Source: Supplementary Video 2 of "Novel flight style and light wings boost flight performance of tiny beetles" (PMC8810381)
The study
The authors combine microscopy of body and wings, high-speed filming and computer simulation of airflow to study how Paratuposa placentis, a featherwing beetle about 0.4 mm long, flies. Its wings are a narrow blade fringed with bristles instead of a full membrane. Adults were collected in Vietnam and filmed the same day.

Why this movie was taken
It is one of the raw recordings (individual PP4) from which the positions of wings, elytra (hardened forewings) and body were reconstructed. PP4 was among four recordings chosen as relatively slow flight, close to hovering. The beetle flies freely in a closed 20 mm chamber that held 20–30 insects. Left and right halves are synchronized views from two horizontal cameras at right angles to each other. Infrared light, greyscale, no stain; the insect appears dark. Filmed at 3,845 frames per second with 20 µs exposure; playback speed is not stated, there is no printed clock, and some frames of the file are repeats. Scale bar 1 mm.

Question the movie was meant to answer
How do the wings, elytra and body move during the wingbeat cycle in free flight?

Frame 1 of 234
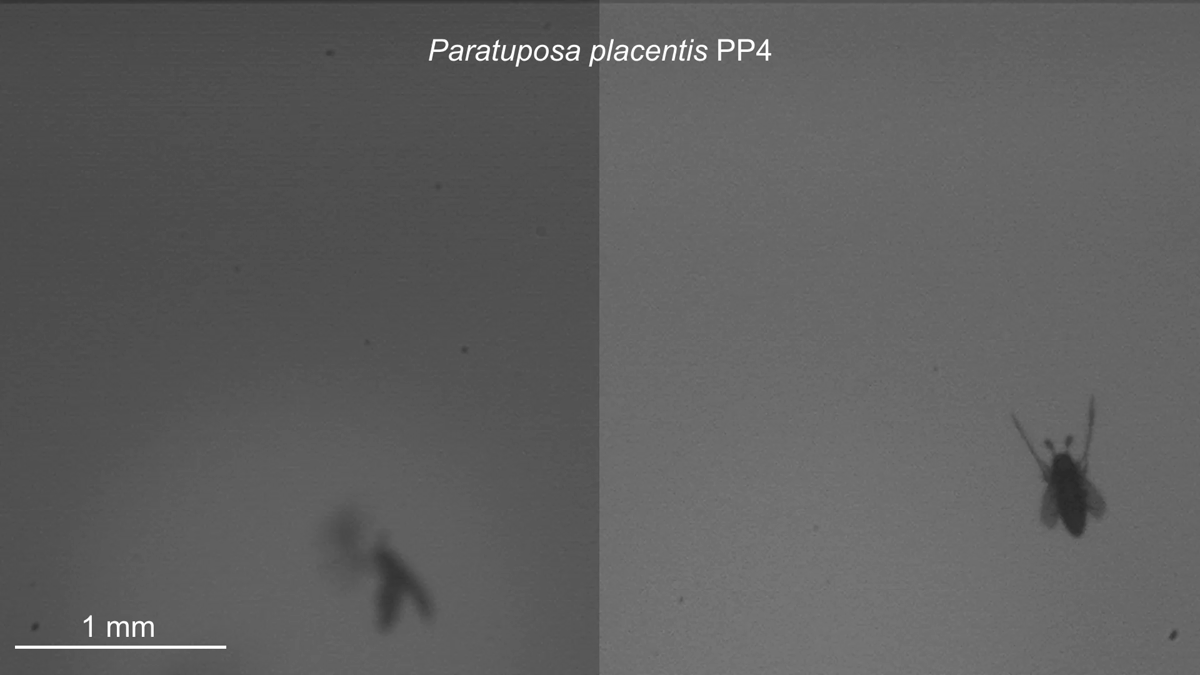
The system is a free-flying featherwing beetle that has to support its weight in air whose viscosity matters greatly at this size. Thoracic muscles drive two hindwings, each a narrow blade on a stalk, fringed with bristles. In other minute insects, air passes so poorly between closely spaced bristles that the fringe works as a leaky paddle, giving much of a membrane's force for far less mass. The elytra, hardened forewings that cover the folded hindwings at rest, are held open in flight. The recording asks how wings, elytra and body move relative to one another through each beat, and one frame cannot show that.

The beetle is already airborne, with its body steep and head up: clubbed antennae point upward, and both elytra stand open beside the abdomen. The hindwings reach forward past the head as two thin lines, so their blades are probably nearly edge-on to this camera. In the perpendicular view, body and elytra form a narrow V, and a faint patch, probably the wings, lies on the side away from the elytra. That would place the wings ventrally, perhaps near a stroke reversal, though defocus in this view and the lack of motion leave the phase uncertain.

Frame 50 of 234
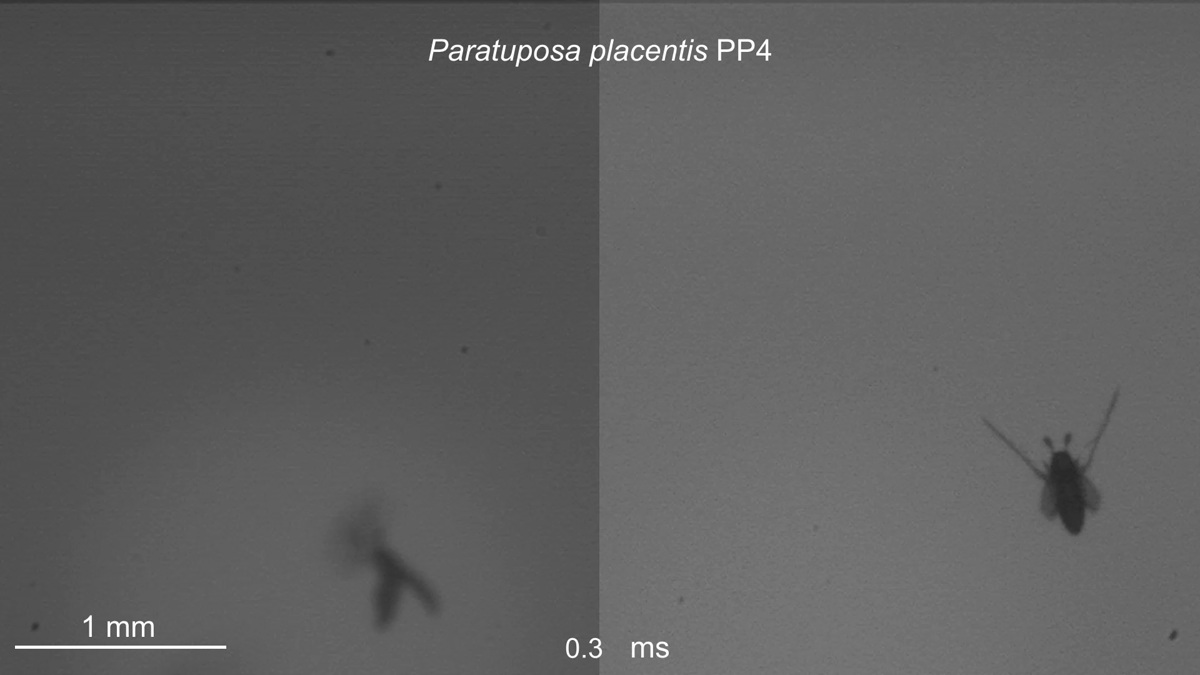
The beetle has apparently just passed ventral stroke reversal, and its hindwings are now separating and sweeping back toward the dorsal side. Facing the body, the angle between the two wings has roughly doubled, from about 30° to 65°. In the perpendicular view, the wing patch has moved up and closer to the head. This supports the earlier ventral placement and suggests the start of an upstroke. The printed clock reads 0.3 ms, about one camera interval, so the wings moved this far in a tiny fraction of a millisecond. They still look thin from the front, so the blades probably remain nearly edge-on to that camera.

The elytra also move: in the side view they stand slightly farther from the abdomen, rotating opposite to the wings. The body axis barely changes. Such counter-rotation could offset some of the pitching reaction from the wings, but a single step cannot establish this.

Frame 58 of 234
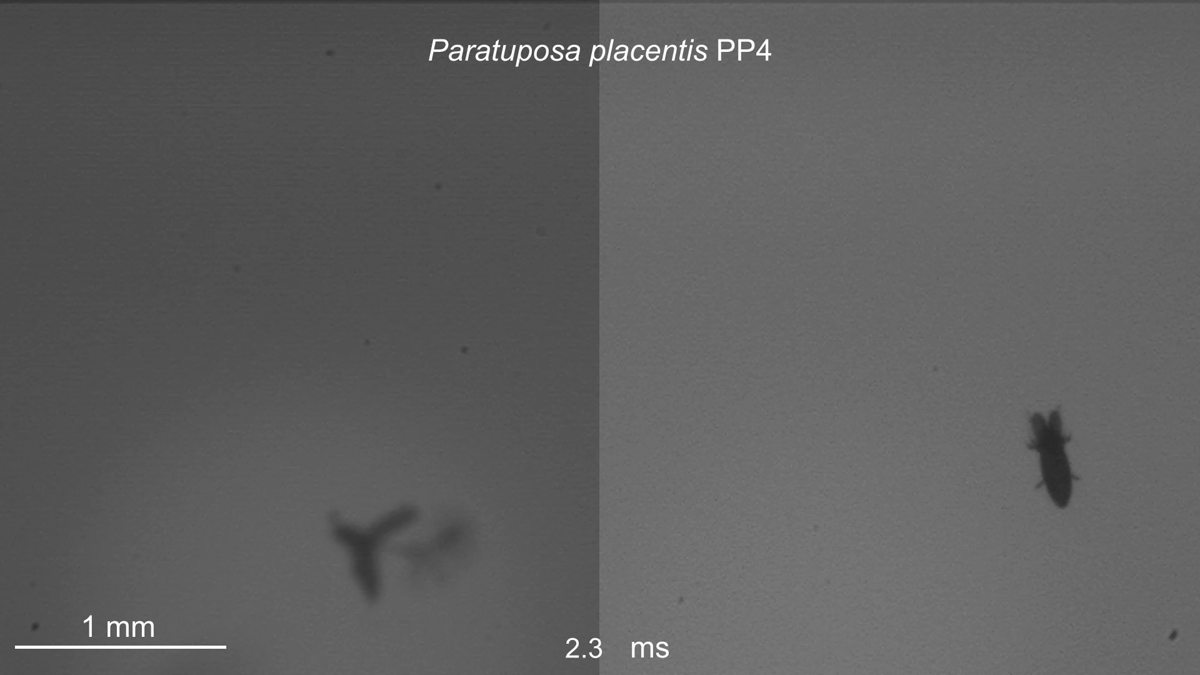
The beetle has completed the main dorsal sweep and begun lifting its wings on the dorsal side. Because the body is upright, this anatomical "upstroke" carries the wings backward and down in space. From 0.3 to 1.3 ms they swing from ahead of the head, out sideways and past the abdomen, their bristled blades turning broader to the camera midway. Drag on them should push the insect upward, and the body does rise about 0.12 mm by 2.3 ms. The wings then draw together and disappear behind the body, while the side view shows them rising more slowly toward the elytra. This is probably a low-drag recovery with the blades close together.

The elytra swing about 75°, from beside the abdomen to behind and above the head. The body now tilts some 15°, head toward the ventral side, in the same rotational sense. The elytra may therefore absorb angular momentum that would otherwise pitch the body further, although testing this requires torques.

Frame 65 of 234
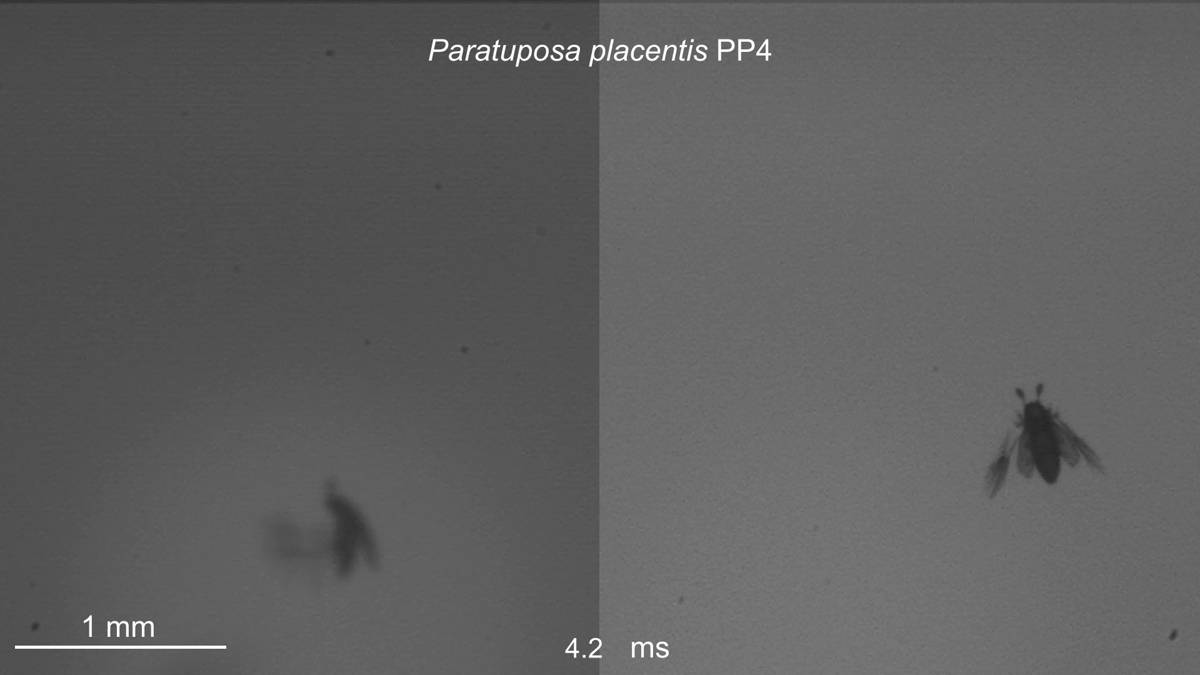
The beetle now makes its anatomical downstroke, apparently a second weight-supporting stroke. By 2.9 ms the wings have finished their dorsal rise and part above the head as thin, nearly edge-on lines. From 3.1 to 4.2 ms they sweep out sideways and down past the abdomen. The blades turn broad, fringes visible, and the side view shows them crossing from dorsal to ventral. Since wings also moved downward in space during the upstroke, both half-strokes probably push the insect up by drag, each separated by a slower, thin-profile recovery. The body rises another 0.1 mm or so, faster during this sweep than before it, which fits.

The elytra stay raised until about 2.9 ms, then swing down beside the abdomen as the wings sweep, turning opposite to them. The body tilts back by roughly 15°, reversing its earlier pitch. This strengthens the case for elytra as inertial counterweights. The ventral recovery remains to be seen, so one cycle lasts longer than 4.2 ms.

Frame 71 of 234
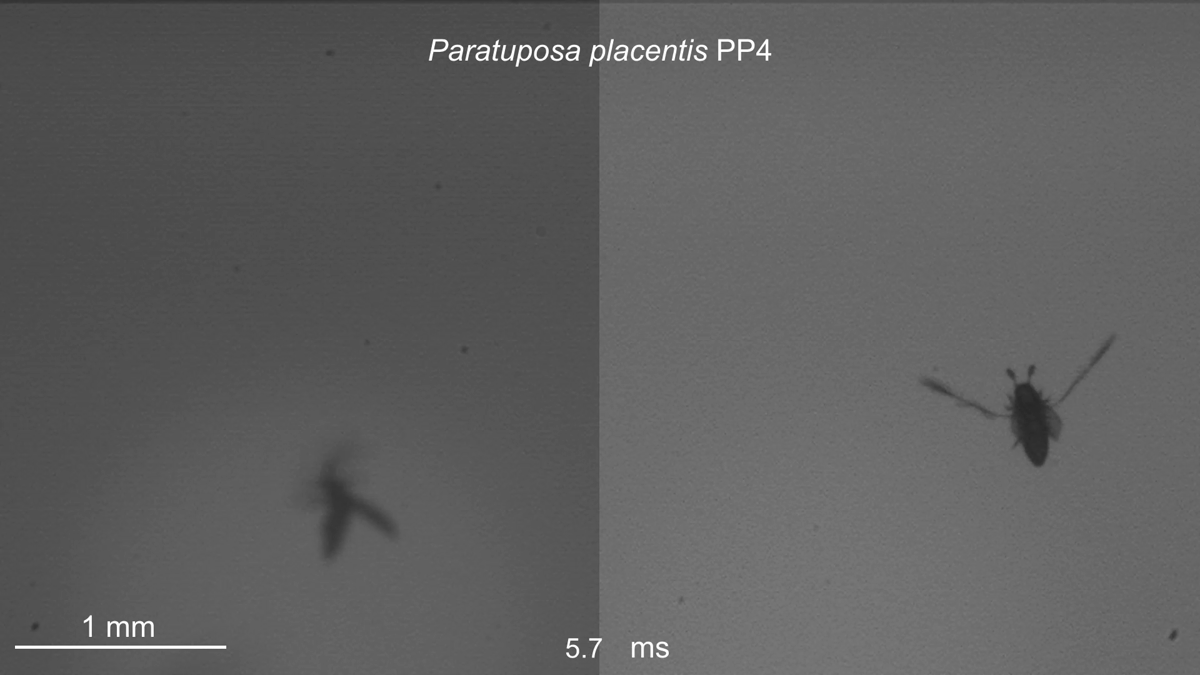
The beetle completes its ventral recovery and starts another anatomical upstroke, closing the first full cycle seen here. From 4.4 to 4.9 ms the wings come together in front of the body and rise past the head as thin lines, while the side view confirms they stay ventral. Blades held edge-on and close together probably reduce downward drag. The body still climbs about 0.08 mm, but antennae and abdomen tip both slow from about 90 to 40 mm/s as the wings go up, so recovery probably costs lift. The tips cover roughly 0.6 mm in 0.5 ms, so my "slower" recovery does not clearly hold on this ventral side.

By 5.2–5.5 ms the wing posture matches that at 0–0.3 ms, giving a period near 5.2 ms, or about 190 beats per second. At 5.7 ms the wings spread sideways and one blade begins to broaden.

The elytra stay near the abdomen until about 4.9 ms, then swing away dorsally, opposite to the wings. The abdomen tilts some 10° ventrally, but almost all of it by 4.9 ms, while the elytra stop falling and turn back; it hardly moves as they open. That fits a reaction to the elytral reversal, although the rising wings could also turn the body.

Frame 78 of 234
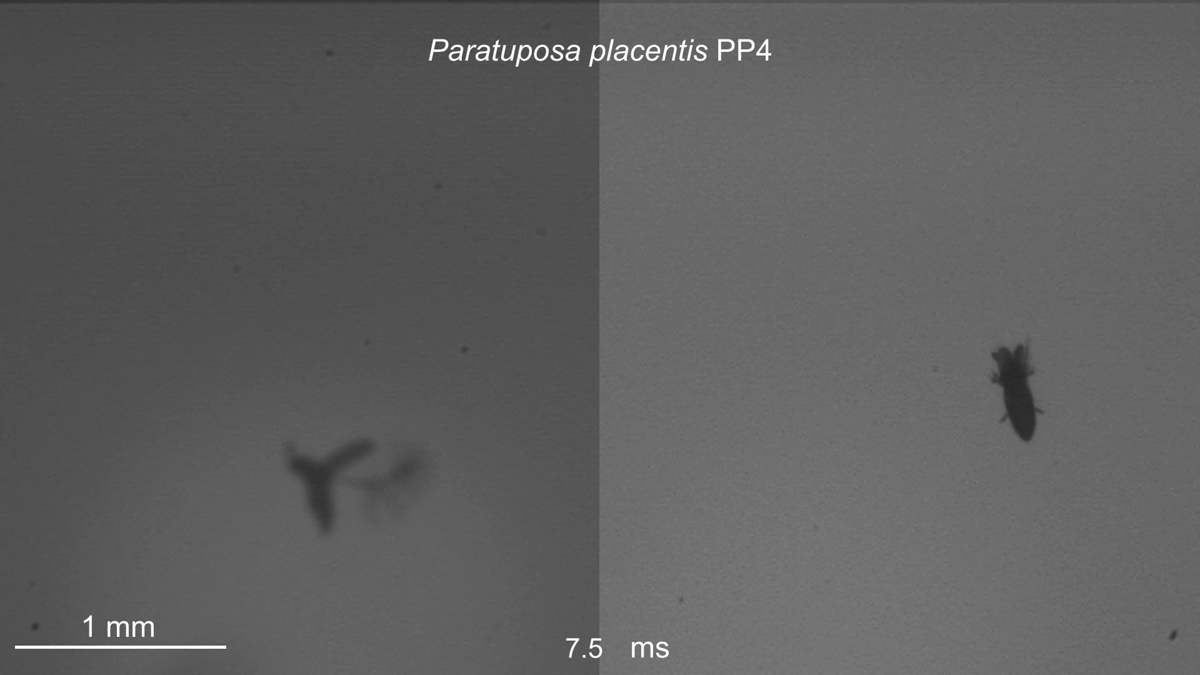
The beetle repeats its anatomical upstroke: a broad power sweep, then a dorsal recovery. From 5.7 to 6.2 ms the wings swing out and down past the abdomen. By 6.8 ms only narrow tips show below it. The wings then stay hidden behind the body while the side view shows them climbing slowly toward the elytra. This matches 0.3–2.3 ms, supporting a roughly 5.2 ms cycle and a recovery that is slow only dorsally. One wing reaches its low position ahead of the other, but the body leans sideways, so this need not mean unequal muscle drive.

The elytra rotate about 65° upward, half of it by 6.2 ms, while the body pitches some 15° the same way, again fitting inertial counterbalancing of the wings.

The body rises about 0.12 mm. The abdomen tip speeds up to about 80 mm/s in the sweep and eases to about 60 by 7.5 ms, partly because the body stops pitching. This is a gentler loss than in the ventral recovery just before, so dorsal recovery seems to cost less lift. Gravity alone would remove about 10 mm/s per millisecond.

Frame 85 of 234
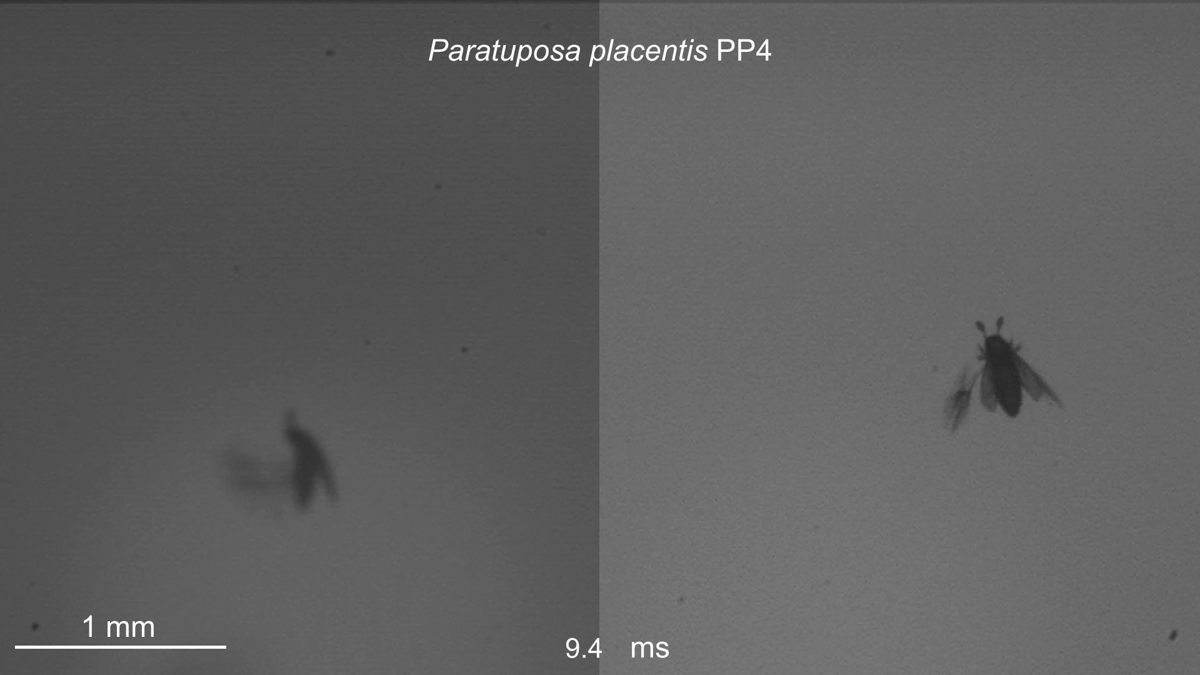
The beetle repeats its anatomical downstroke, its hindwings again rowing air downward on broad, bristled blades. By 7.8–8.1 ms they emerge and part above the head as thin lines, ending the dorsal recovery. They then spread outward, showing open fringes at 8.8 ms, and reach low beside the abdomen by 9.4 ms. The side view confirms the crossing from dorsal to ventral, between 8.3 and 8.8 ms. These postures follow those at 2.9–4.2 ms by about 5.2 ms, so the period now holds for both half-strokes. One wing looks lower throughout, which probably reflects the body's sideways lean.

The body rises about 0.11 mm, somewhat faster once the wings spread, supporting drag-based lift in this half-stroke; pitching also moves the abdomen tip, so the speed difference is tentative.

The elytra remain raised while the wings part, then fall through roughly 90°, mostly after 8.3 ms. They turn opposite to the wings while the body pitches back 10–15° with them. This recurring phase relation strengthens the inertial-counterweight explanation, though elytral drag could also contribute.

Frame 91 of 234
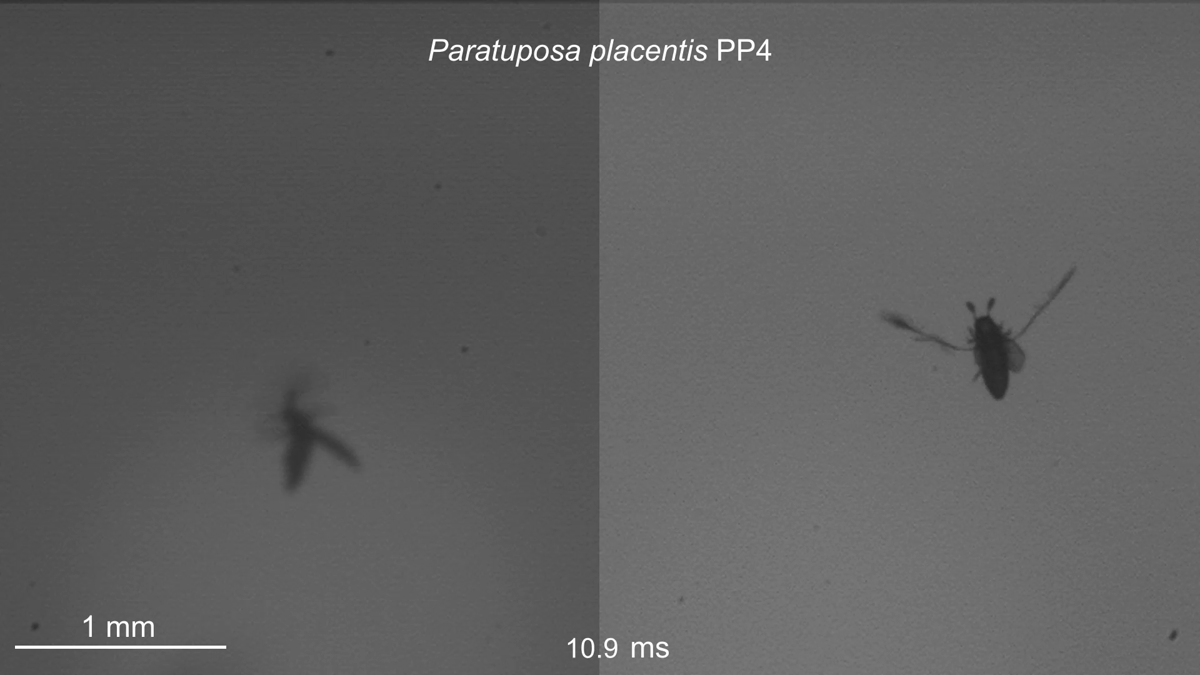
The beetle makes its second ventral recovery and enters a third anatomical upstroke. By 9.6 ms the bristled wings have closed in front of the body. By 10.1 ms they rise past the head as thin lines, still ventral in the side view. They open into a V at 10.4–10.7 ms, matching 0–0.3 and 5.2–5.5 ms, so the roughly 5.2 ms period now holds for two full cycles. At 10.9 ms the wings spread and one blade starts to broaden. The wings differ by about 30° from vertical but much less from the body's own axis, so the sideways lean explains most of that asymmetry.

The body climbs about 0.08 mm, again slowing as the wings rise. Antennae and abdomen tip both fall from about 90 to 40 mm/s within a millisecond, so pitching alone does not explain it; ventral recovery probably does cost lift.

The elytra stay close to the abdomen until about 10.1 ms, then open dorsally to around 60°. The abdomen swings 5–10° ventrally by 10.1 ms, before that opening, and then holds nearly still. As at 4.9 ms, the swing coincides with the elytra reversing, so it fits a reaction to that reversal better than a steady counter-rotation.

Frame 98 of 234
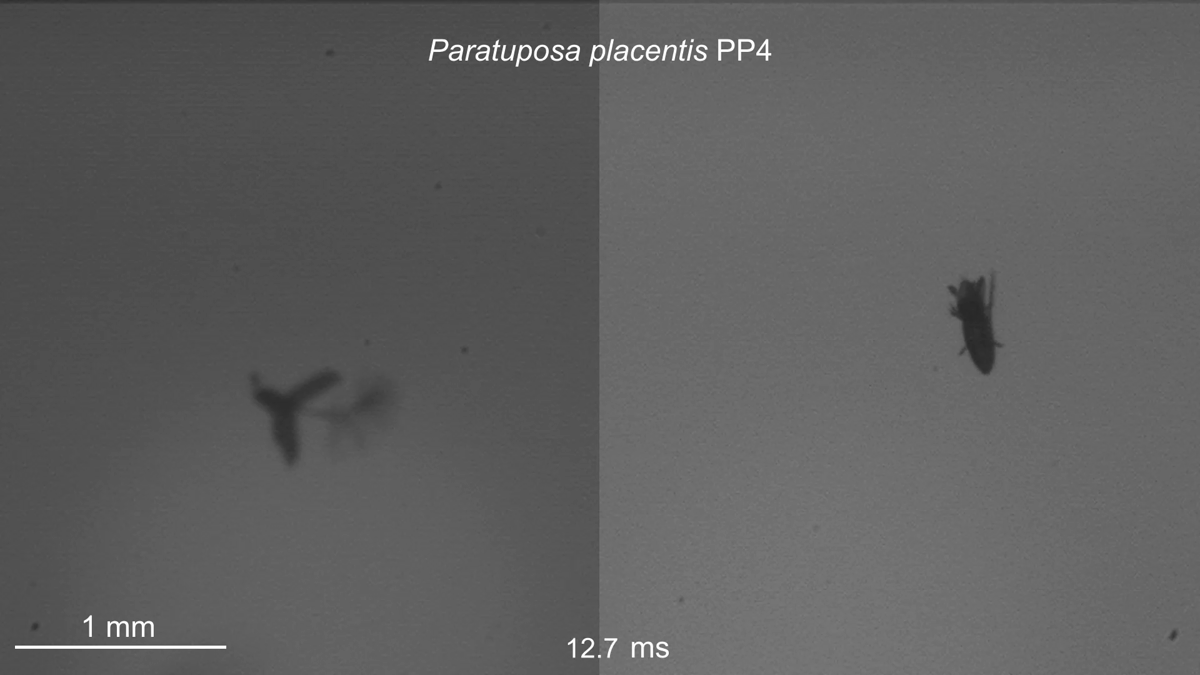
The beetle makes its third anatomical upstroke and shows more clearly why dorsal recovery should cost little. From 10.9 to 11.4 ms, broad fringed blades row outward and down. By 12.0 ms the wings have drawn together behind the abdomen, with their tips just below it, and they then climb more slowly. By 12.7 ms, one wing shows as a thin line beside the head, while the side view shows a wide, bristly patch near elytral height. Thin from the front but broad from the side, the blades probably lie near the body's midplane and rise within their own plane, reducing downward drag. Being close together could shield them further.

The elytra swing up about 65°, mostly by 12.0 ms, while the body tilts roughly 15–20°, head ventrally, again fitting inertial counterbalancing. The body rises about 0.12 mm; the abdomen tip slows from above 80 to between 50 and 60 mm/s late in recovery, partly because the body stops pitching. This third matching upstroke supports a stable cycle of about 5.2 ms.

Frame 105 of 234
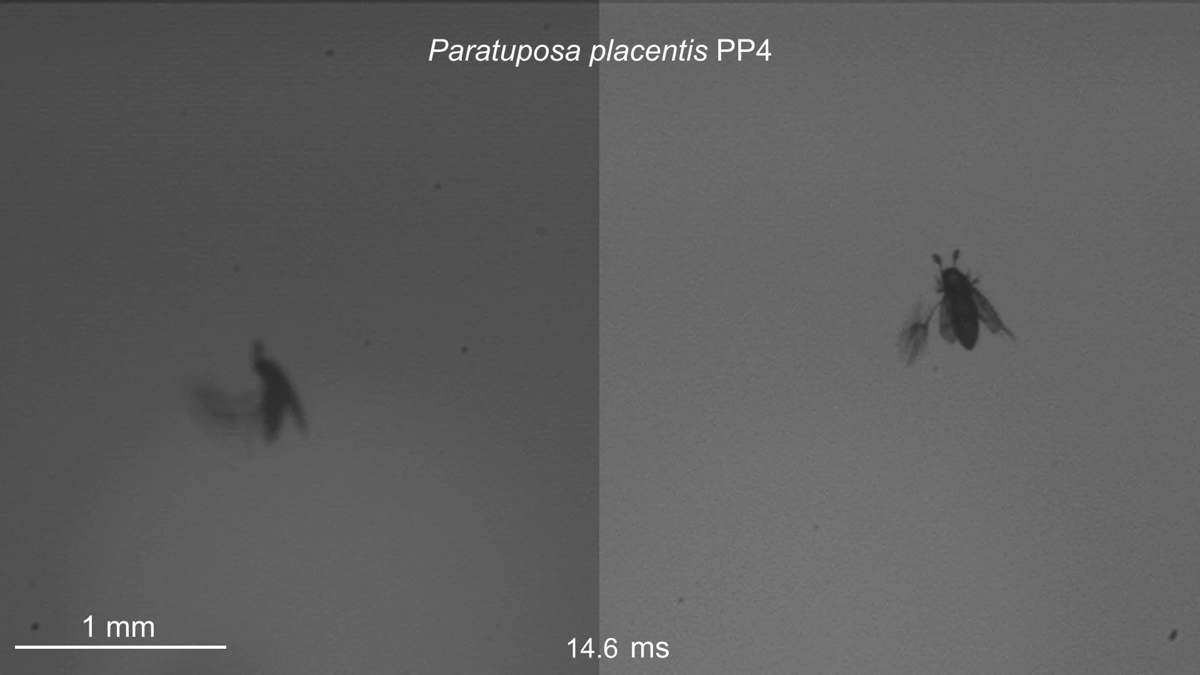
The beetle makes its third anatomical downstroke, rowing both bristled hindwings from the dorsal side out and down to the ventral side. By 13.0-13.5 ms the wings clear the head and open into a V. They lie nearly straight out with open fringes at 14.0 ms and are low beside the abdomen by 14.6 ms, while the side view shows them crossing to the ventral side between 13.5 and 14.0 ms. The body rises about 0.1 mm, faster after 13.5 ms, as expected if spread blades add upward drag, although pitching also shifts the abdomen tip.

The elytra stay raised until about 13.5 ms, then fall through roughly 90°, more than half of it by 14.0 ms. They turn opposite to the wings, and the body pitches back with them, again fitting inertial counterbalancing.

One blade often looks broader than its partner, most clearly at 14.6 ms. Sideways lean alone does not explain this; a slight yaw probably contributes, but unequal blade rotation remains possible.

